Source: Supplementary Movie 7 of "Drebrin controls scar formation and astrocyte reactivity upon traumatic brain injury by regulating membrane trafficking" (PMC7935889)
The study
The authors compare astrocytes from normal and drebrin-knockout (Dbn-/-) mice, in injured brain and in scratch-wounded cultures, and examine the cytoskeleton and membrane trafficking.

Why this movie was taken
It follows one drug treatment live in a cultured mouse cortical astrocyte lacking drebrin. There is a single view, at the cell's leading edge. The cell expresses GFP-RAB8A, which marks membranes carrying the small GTPase RAB8A, and microtubules are labelled with the live dye SiR-tubulin. The colours are not stated, but green should be GFP-RAB8A and magenta SiR-tubulin. During the recording 100 µM CK-666 is added; it inhibits Arp2/3, the complex that nucleates branched actin filaments. Actin itself is not labelled. Images are single confocal sections. Recording began 5 min before the drug and continued for 5 min after it. The frame interval is not given, and no clock or scale bar is visible in the first and last frames.

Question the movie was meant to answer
Does inhibiting Arp2/3 change the RAB8A-labelled membranes in this cell, and how are they arranged relative to microtubules before and after the drug?

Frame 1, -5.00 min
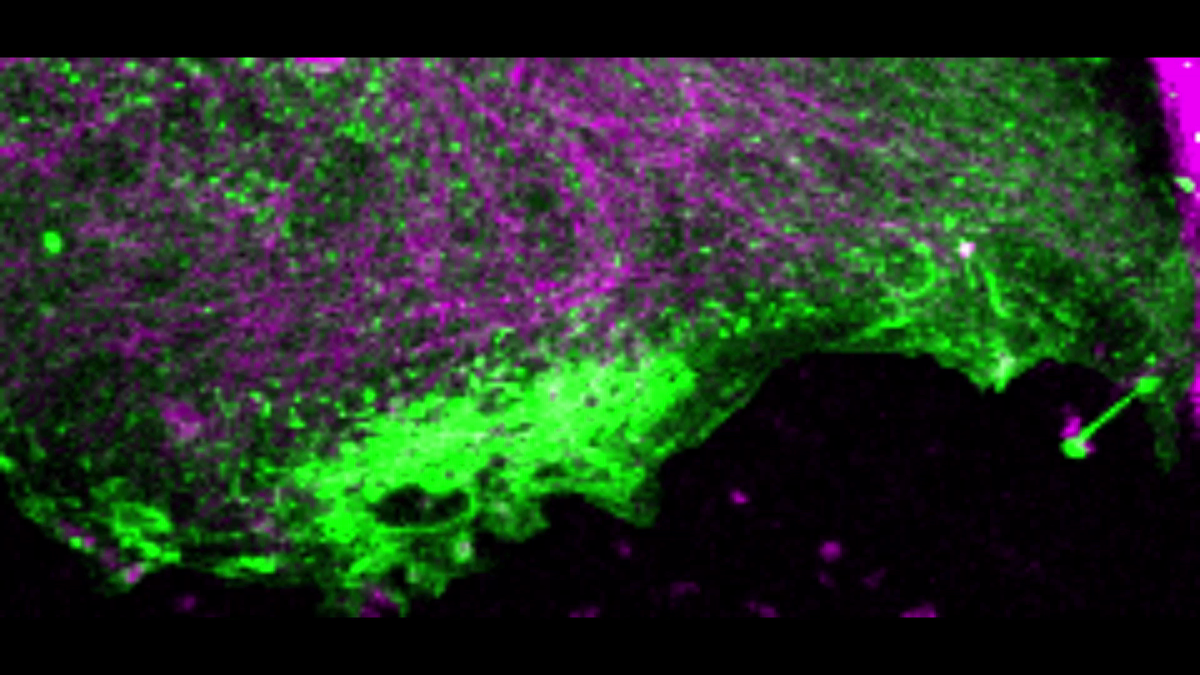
This cultured astrocyte lacks drebrin, a protein that binds and stabilises actin filaments, and its leading edge is where membrane traffic, microtubules and actin meet. In other cells, RAB8A in its GTP-bound form recruits effectors to recycling and exocytic membranes, which can stretch into tubules (PMC8113518). Arp2/3 builds branched actin that pushes the edge into ruffles and can also push on, pinch or confine endosomal membranes. CK-666 will test whether this actin, unseen here, determines how the RAB8A membranes are organised when drebrin is absent.

Five minutes before the drug, the cell holds most of its bright GFP-RAB8A in one dense mass just behind an irregular edge that is probably ruffling. The mass is too bright and crowded to separate packed vesicles, short tubules and folded plasma membrane. Deeper in the cell, RAB8A is mostly in scattered puncta among the microtubules; a few curved or linear RAB8A structures farther along the margin may be tubules or membrane folds. The microtubule mesh continues through the mass and ends at its outer border, although bright RAB8A hides it. Its signal is roughly half as strong there as just behind, so the mass overlies the sparser rim of the array, and only the thin lamella lies beyond. RAB8A also rims a dark oval, either a large vacuole or a gap in the lamella.

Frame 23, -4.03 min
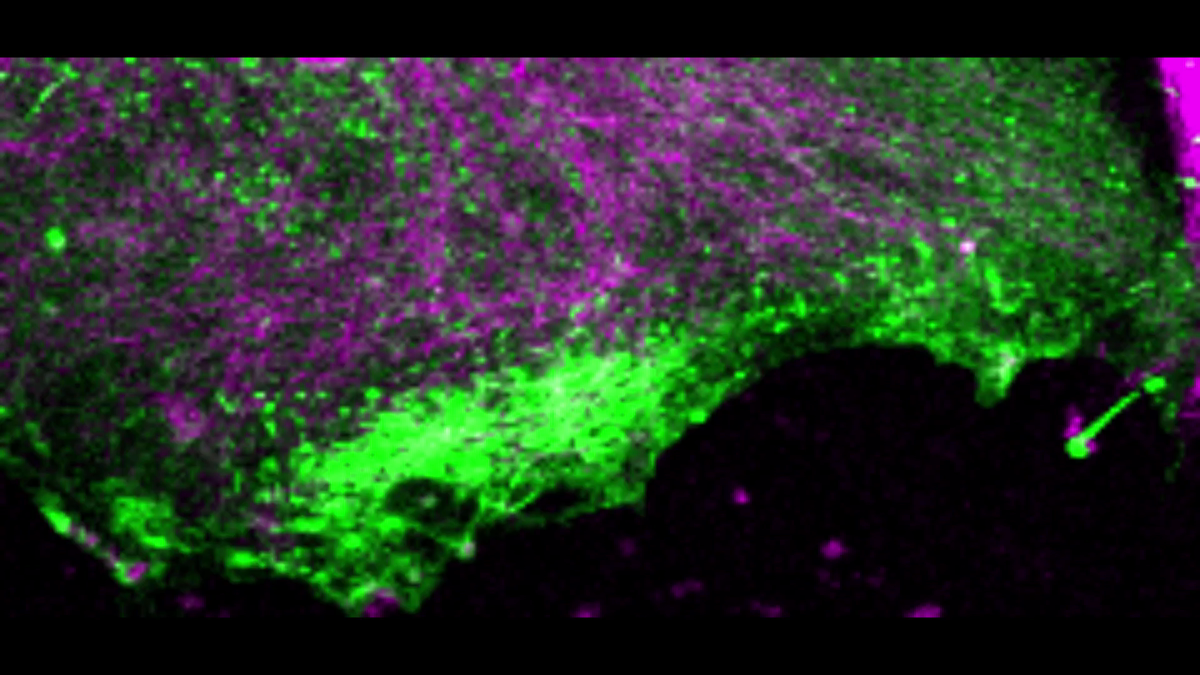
Before any drug, the leading edge is already reshaping, while the RAB8A mass behind it stays in place. The cell's lobed margin becomes smoother as a thin RAB8A-positive sheet spans the notch between two lobes and bounds a second dark space beside the first. This suggests ruffles folding over medium, possibly forming macropinosomes; one confocal section cannot show whether either space is sealed, but the new one makes a similar origin for the first oval more plausible. Arp2/3-driven branched actin probably powers this ruffling, though actin is unlabelled.

RAB8A membranes also rearrange without CK-666. The curved structure farther along the margin breaks into short pieces or leaves the focal plane, and a thin linear profile, probably a tubule, appears deep in the cell. Occasional tubules after the drug would therefore not by themselves show a drug effect. The microtubule mesh keeps its overall layout and still thins within the mass without ending there. A new image arrives only about every 20 s, too seldom to follow single carriers.

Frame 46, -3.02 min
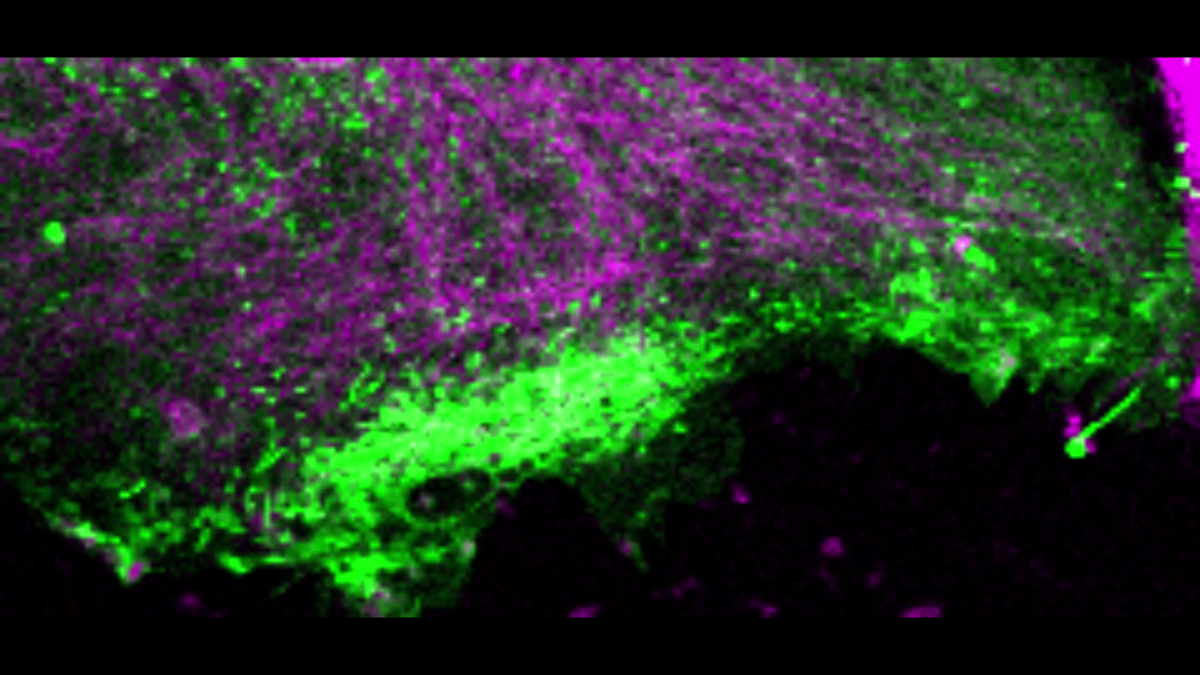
Still before the drug, the leading edge switches from bridging its notch to pushing out new membrane. The sheet spanning the notch withdraws and the second dark space opens to the medium, so it did not become a macropinosome. The first oval persists behind a thin RAB8A-positive strand, but whether it is sealed remains unclear.

Just beside the notch, a thin lamella spreads beyond the RAB8A mass: first a small bulge, then a rounded lobe, then a broader sheet with a pointed tip. Branched actin probably drives it. The lamella carries only faint RAB8A and no obvious microtubules, so it extends without the bright RAB8A membranes or the dense microtubule array moving in with it.

The mass stays put and shows more small dark holes, perhaps vesicle lumens or gaps between packed membranes. Short rod-like RAB8A profiles become clearer along its inner border, where microtubules thin out; some tubulation therefore already occurs without CK-666.

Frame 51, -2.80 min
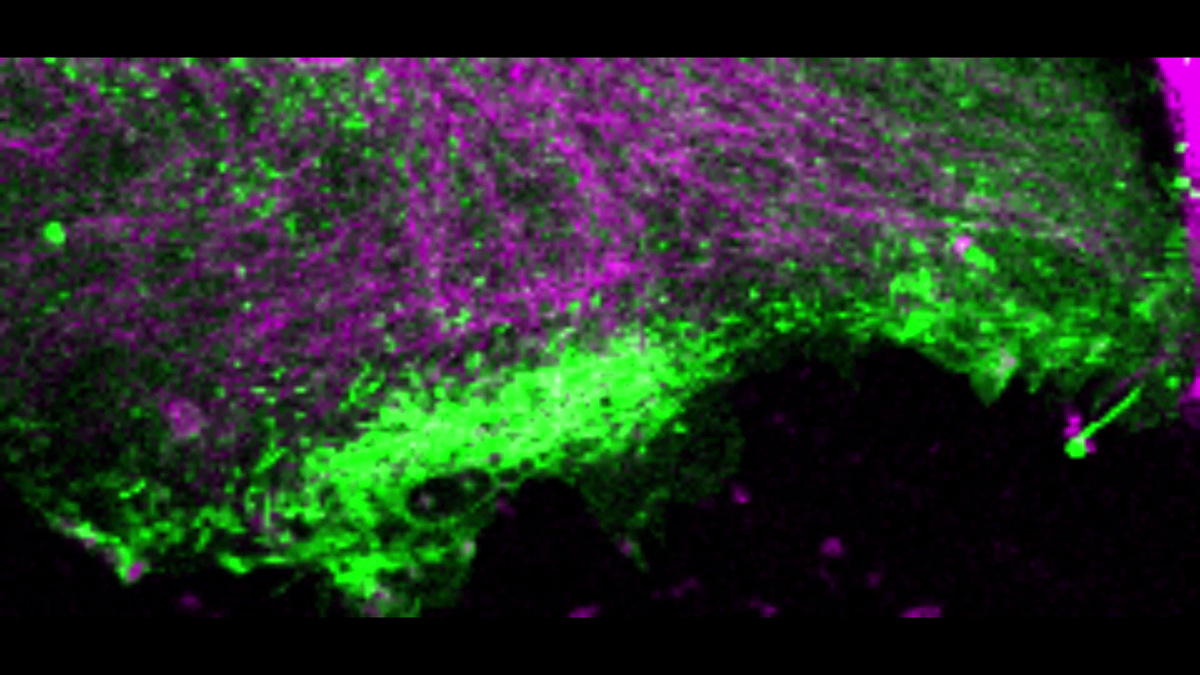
The astrocyte shows no change here because the view is the same image held over: the new lamella, the RAB8A mass, the oval space and the microtubule mesh match the previous view down to individual puncta. It says nothing about whether protrusion has paused or the RAB8A membranes are stable, and CK-666 has not yet been added.

The held view does show that the concave margin beside the mass has a similar layout. Short RAB8A profiles line the zone where microtubules thin out, and a faint, narrow fringe of lamella lies beyond them. Bright RAB8A membranes therefore occupy the sparse outer rim of the microtubule array, just behind the thin edge, along more of this margin than the mass alone, which is a useful baseline for the drug.

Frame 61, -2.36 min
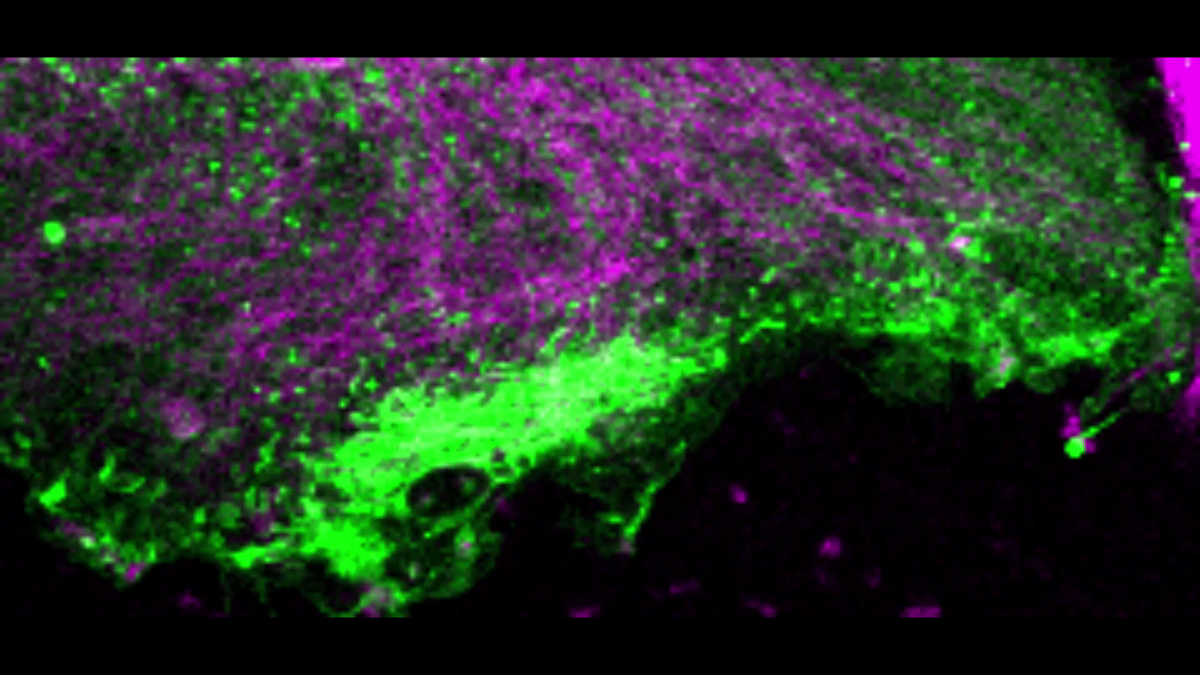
The leading edge keeps remodelling before the drug, but protrusion shifts along it. The lamella beside the notch pulls back on its outer side: its rounded flank withdraws first, leaving a slanting edge with a bright RAB8A strand running to the still-anchored tip. That strand could be membrane folding as the sheet retracts or a RAB8A tubule; one section cannot separate them. Meanwhile, thin RAB8A-poor lamella spreads from the concave margin, and the lobe on the other side of the notch rounds out. Locally alternating branched-actin assembly and retraction probably drive this cycling.

The RAB8A mass stays anchored but looks more compact, with fine streaks roughly along its length that suggest packed tubules or folds. Many microtubules beneath it also run along its length, so they could hold or align these membranes, though this is a guess. Along the concave margin, many short rods give way to puncta and a more continuous bright rim, by rearrangement or a slight focus shift. The oval persists, and the microtubules still reach the outer border of the mass but not the cycling lamella beyond it.

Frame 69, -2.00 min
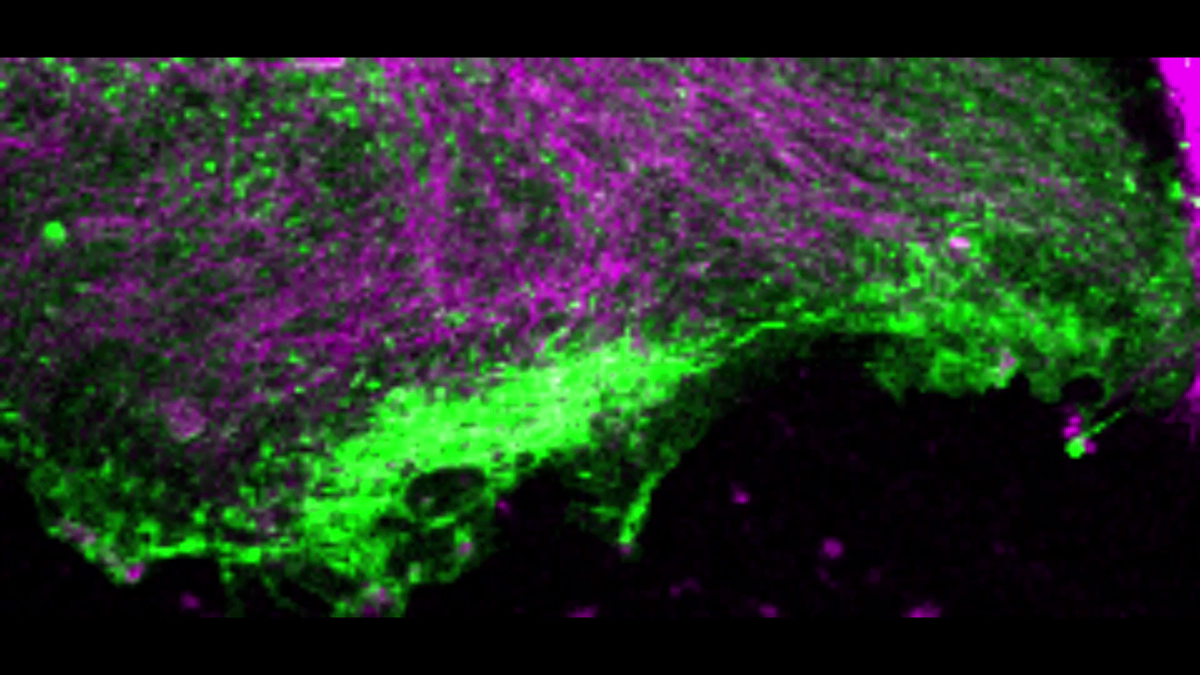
RAB8A membranes now enter part of the protruding edge, still without CK-666. The thin lamella beyond the concave margin, faint at the last update, now contains brighter, patchy RAB8A and has a scalloped border. Carriers may have moved in behind the protrusion, or the sheet may have folded into a ruffle that stacks more membrane in the section. RAB8A-poor lamella can therefore be a passing state.

Between this lamella and the mass, short pieces give way to a nearly continuous thin RAB8A line along the margin: an elongated tubule or a membrane fold. On the opposite flank of the mass, curved rods are replaced by finer puncta, with a linear profile along the edge, while the bright clump below the oval becomes less compact. Membranes thus change shape in opposite directions at different sites, though slight focus drift could contribute.

The main mass and oval persist. Microtubules still run beneath the mass to its outer border, so the edge remodels beyond them.

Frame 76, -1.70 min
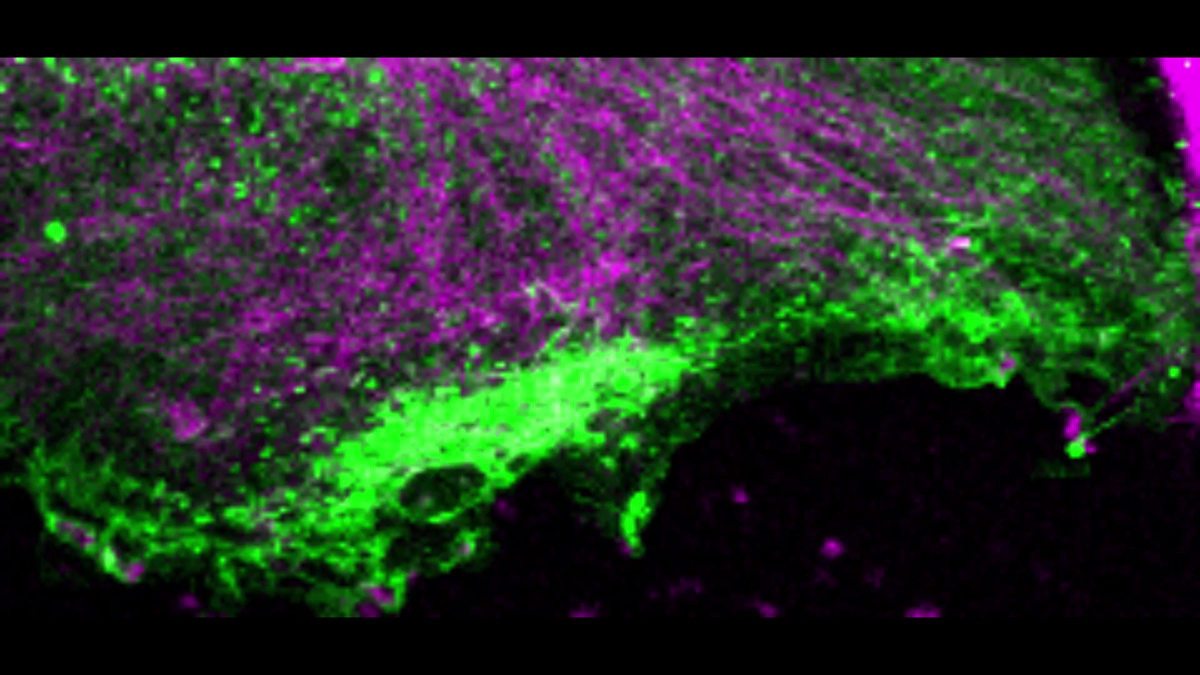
Before CK-666, the leading edge swings back to spreading, most clearly along the concave margin. A thin RAB8A-poor lamella now fills the bay beside the mass, and the neighbouring scalloped border has smoothed. Branched-actin assembly probably drives this. The thin RAB8A line that marked the old margin is now interrupted and lies behind the new edge. This fits a membrane fold flattening as the sheet advances, although a tubule breaking up would look similar. Beside the notch, the strand at the anchored tip has shortened into a clump, as expected if retracting membrane is bunching there.

On the mass's opposite flank, the linear RAB8A profile gives way to a patchy network with faint lamella beyond it, and the adjoining end of the mass thins. A fine, bent RAB8A profile, probably a tubule, now lies among microtubules just inside the mass. Its pale overlap suggests close proximity, but not attachment. The core of the mass and the oval persist, and the microtubule mesh neither advances into the new lamella nor changes layout.

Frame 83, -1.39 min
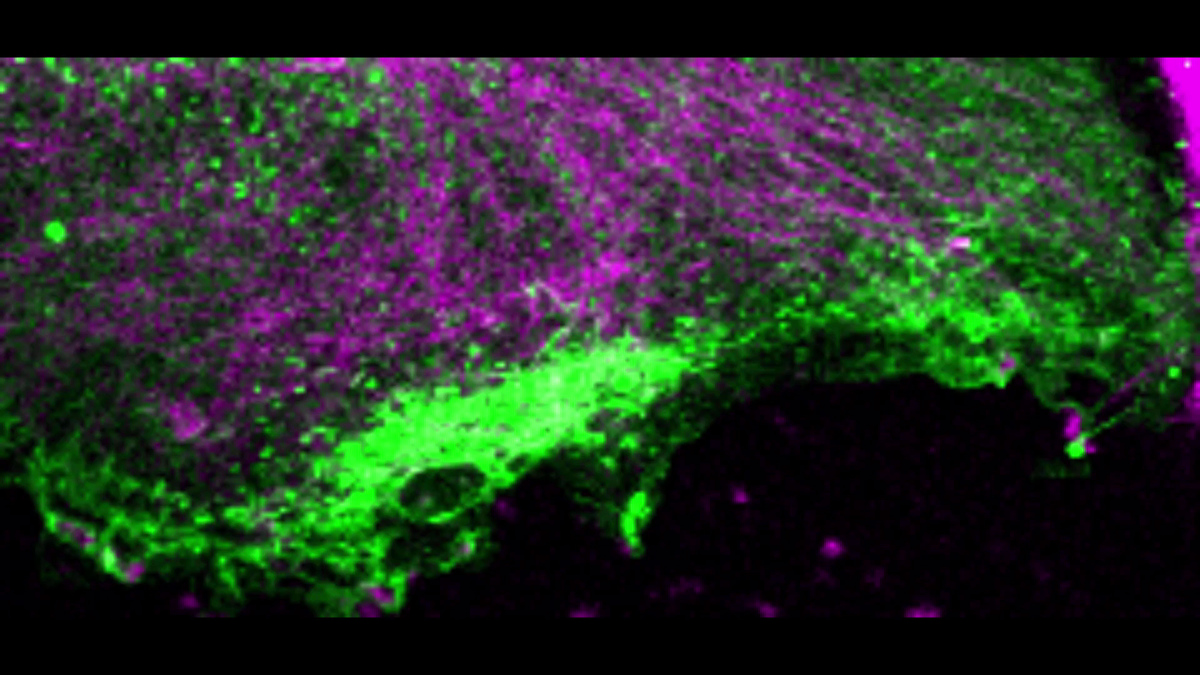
The astrocyte shows no change because the same image is still held: the spread lamella, the RAB8A mass, the oval and the bent profile among the microtubules all match the previous view. It is not evidence that ruffling or membrane traffic has paused. CK-666 has not yet been added.

The held view does refine the baseline. At the far end of the concave margin, roughly parallel microtubules run toward a second, looser cluster of RAB8A membranes, and the two signals overlap along its inner border. As at the main mass, RAB8A membranes here share the rim of the microtubule array. Microtubules could be delivering RAB8A carriers to this part of the edge, but without visible movement that remains a guess, and overlap in one section does not show attachment.

Next to the outer attachment, a small, faint RAB8A patch lies in the medium, separate from the margin. It may be the first sign of membrane rising out of the section or touching down farther out, but it is too small to interpret yet.

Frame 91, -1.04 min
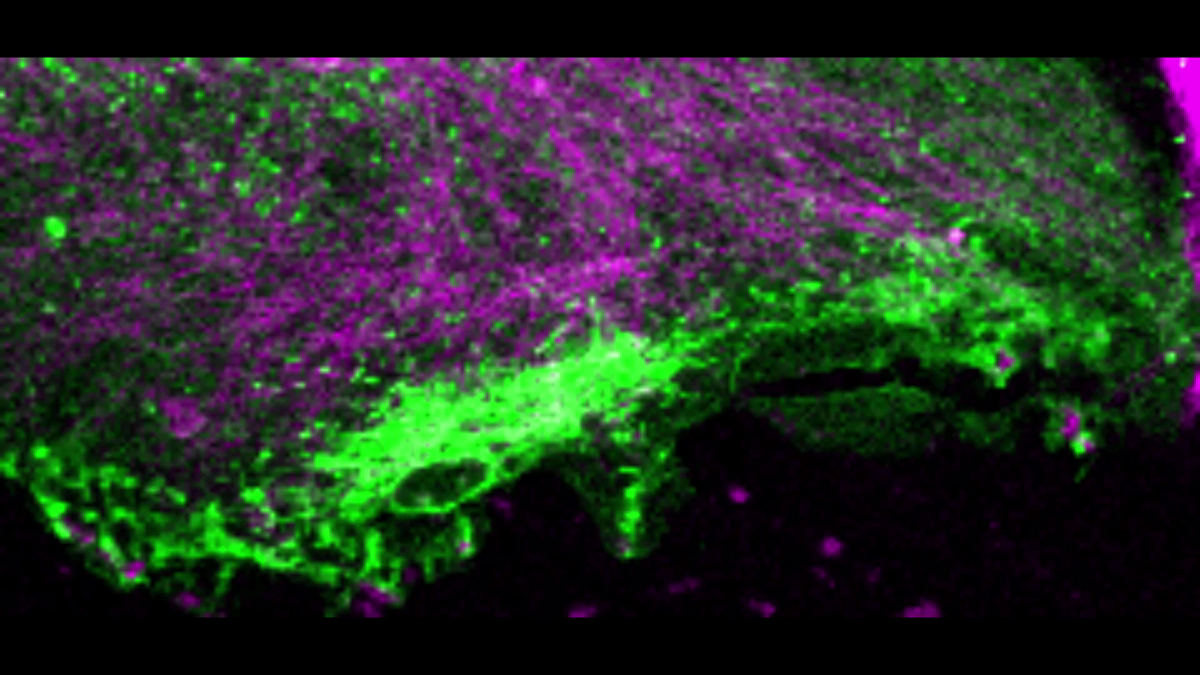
Still before CK-666, the astrocyte is probably folding a sheet of membrane over the concave bay. A broad, faint RAB8A-positive sheet appears in the medium, detached from the margin. By the next update it is broader, lies closer and nearly meets the margin beside the mass, leaving a slit. A ruffle that arches above the section, touches down farther out and then sweeps back would explain this, since a sheet growing in this plane should extend from the edge. Another cell's lamella is less likely but possible.

Around the notch tip, lamella spreads again on both sides of a beaded RAB8A strand, so the earlier retraction there was reversible. In the looser cluster, small rings, perhaps vesicles or cupped folds, appear and then blur, while the thin arm to its outer attachment disappears from the section.

Short RAB8A spikes, probably tubules, now project from the mass deeper into the microtubule array in place of the bent profile. The mass and oval persist, so even large edge remodelling leaves them in place.

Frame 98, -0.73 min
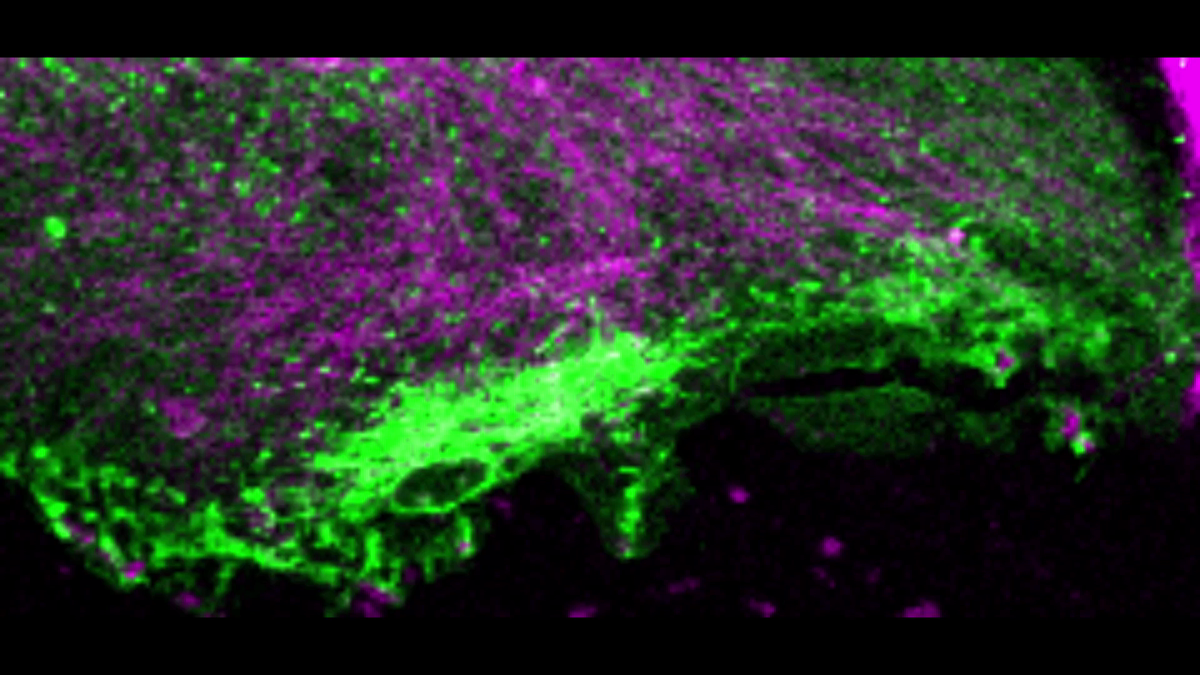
The astrocyte shows no detectable change over these 18 seconds: the detached sheet, the slit, the beaded strand at the notch tip and the spikes on the RAB8A mass all match the previous view. The edge remodelled clearly between earlier updates, so this is most likely the same image held over. It does not show that the ruffle has stalled or the spikes are stable, and CK-666 has not yet been added.

The held view adds some detail to the folding idea. The detached sheet carries weak, fairly even RAB8A without resolvable carriers or microtubules, as expected for thin lamella, and its signal is slightly stronger along part of the border facing the cell. Membrane turning upward there, out of the section, could produce that rim and fits an arched ruffle, but a neighbouring cell's edge could also look like this. Whether the slit closes or opens at the next update should help decide.

